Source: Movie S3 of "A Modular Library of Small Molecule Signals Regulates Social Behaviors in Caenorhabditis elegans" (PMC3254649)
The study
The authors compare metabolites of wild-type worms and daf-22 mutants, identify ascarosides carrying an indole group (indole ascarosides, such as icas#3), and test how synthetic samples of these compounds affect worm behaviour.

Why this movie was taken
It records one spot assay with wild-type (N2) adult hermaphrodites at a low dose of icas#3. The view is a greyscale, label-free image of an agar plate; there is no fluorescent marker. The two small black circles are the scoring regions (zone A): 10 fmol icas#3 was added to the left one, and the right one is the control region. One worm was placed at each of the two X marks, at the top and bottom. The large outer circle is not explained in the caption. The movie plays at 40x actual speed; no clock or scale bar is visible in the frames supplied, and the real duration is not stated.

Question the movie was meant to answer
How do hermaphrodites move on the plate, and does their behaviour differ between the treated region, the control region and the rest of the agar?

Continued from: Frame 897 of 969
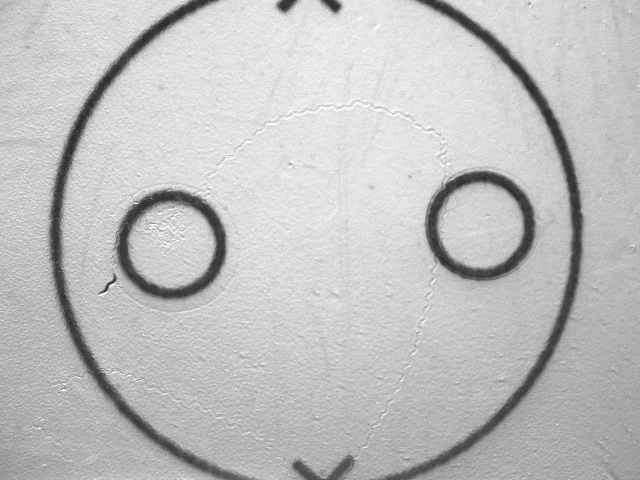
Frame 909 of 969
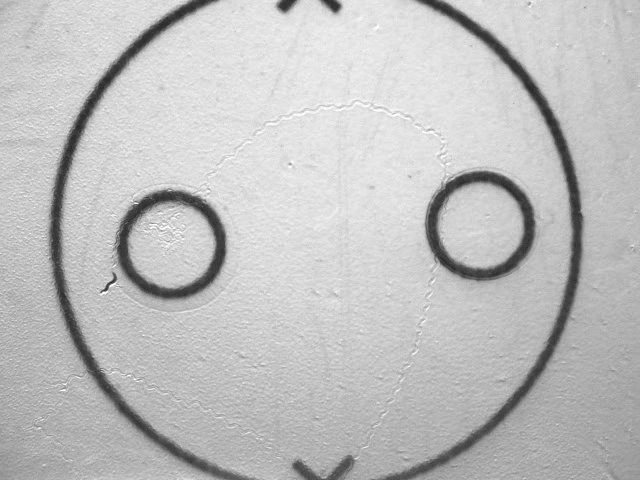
The worm's departure from the icas#3 region stalls, and it falls back into small forward-and-back movements just outside the edge. Its outer end swings to one side by frame 899 with little travel. By frame 903 that end has drawn back roughly a quarter of a body length, while the end nearer the rim shifts only about a tenth, so the body partly bunches into deeper bends as it backs up. The outer end then pushes out again by frame 907, almost regaining its starting point.

The swinging outer end is probably still the head, making this a brief, weak reversal followed by a hesitant forward bout. Calling the outward turn "more like a real departure" was therefore premature. Low-speed behaviour outside the drawn circle would fit icas#3 that has spread through the agar, or a slow motor state that outlasts the stimulus. A spontaneous pause is equally possible over twelve frames, and full roaming has still not returned.

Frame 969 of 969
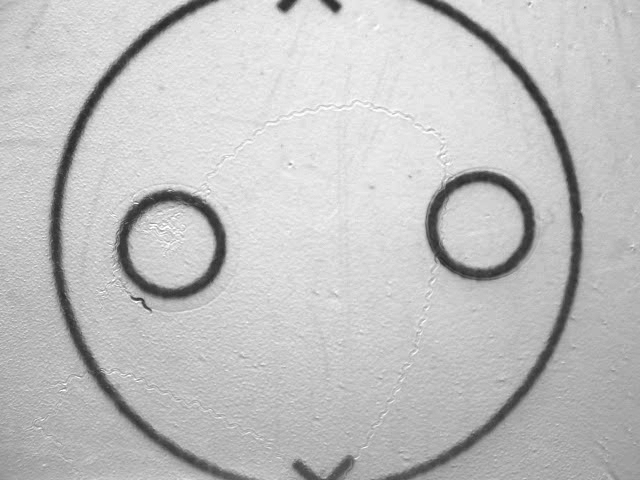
The worm does not complete its departure; it reverses, turns steeply and travels back along the icas#3 drop margin. Until frame 949 it shuttles outward and back by roughly a third to two-thirds of a body length. By frame 959 it is at the drawn edge, folded into a deep hook, and by frame 969 it has moved more than a body length on a new heading along the rim. The formerly outer end swings round to lead, supporting it as the head.

A reversal and deep bend before a new run resembles the reorientation worms use in local search. The final run averages about two-thirds of its approach speed, so slowing is not fixed. The exit by frame 881 is therefore better read as leaving the circle while staying nearby.

Overall, this worm crossed the inside of the control region quickly, reversing only at its far rim, but stayed in or beside the icas#3 region from frame 157 onward. That fits retention by slowing and turning, but one worm cannot exclude spontaneous dwelling.

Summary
A crawling hermaphrodite samples the agar with sensory neurons at its nose, while command circuits set forward speed, reversals and turns. In other work, hermaphrodite attraction to indole ascarosides needs ASK and AIA neurons (PMC3254651); this movie shows behaviour only.

The one visible worm left the lower start mark and crossed the control region in about ten frames, its nose reaching the far rim by frame 53. At that rim it hesitated and reversed twice before moving off at about frame 95. It then crawled to the icas#3 region, entering by frame 157. Until frame 233 it reversed and turned repeatedly at the boundary. It then dwelt inside, shuttling over short distances with active bends, a closed coil (frame 469) and deep turns (frames 569–611 and 765). Near the end of this stay it poked out and withdrew twice (frames 785–799), straddled the edge from about frame 815 and lay along its outer side by about frame 845. It moved slowly and stayed close. After a steep turn by frame 959, it ran along the drop margin at about two-thirds of its approach speed. Sustained icas#3 input could bias the circuits toward slowing and turning, though this is inferred.

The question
The movie answers this partly. On open agar the worm mostly made long forward runs (to frame 53, and from about frame 95 to 157). It did not linger inside the control region. In and around the icas#3 region it reversed and turned (frames 157–233), then dwelt at low speed (to about frame 800), and remained nearby to frame 969. Time spent therefore differed clearly between the regions, consistent with retention by icas#3. Worms off food usually search locally first and range widely later (PMC4358340), so this late dwelling is not simply that sequence. Reversals at the edge are weaker evidence, because the worm also reversed at the control rim. Attraction from a distance is not shown, because the approach could be chance. With one scorable worm, one pass through the control and the control visited first, spontaneous dwelling or local surface differences remain possible. In the companion movie with tenfold more icas#3 on the opposite side, a worm also remained at the treated region, which argues against a simple side bias. The second worm here was never identified.

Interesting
First, low speed coexisted with strong bending: the worm coiled at frame 469 and folded deeply at frames 603–611 while travelling little. Forward drive may be suppressed separately from turning. The observation is secure, the mechanism a guess; track posture while imaging AIA and command interneurons, and compare ASK-ablated worms.

Second, reversals clustered at edges: twice at the control rim, and repeatedly at the icas#3 edge both soon after entry and before exit. A fall in icas#3 could trigger the latter, but the drop margin could trigger both. Slow movement also continued outside the circle until about frame 949, which could mean spread compound or a lasting motor state. Confidence is high for the reversals, low for cause; compare reversal rates at many control and treated rims, and apply icas#3 without a drop edge.

Third, the grooves inside occupy only part of the region, mainly the half nearer the upper start mark, so retention may need neither climbing to the centre nor wide search. Uneven compound or agar, or the worm's own tracks, could also confine it. Confidence is low; map many worms on uniform icas#3, fresh spots and pre-tracked control spots.

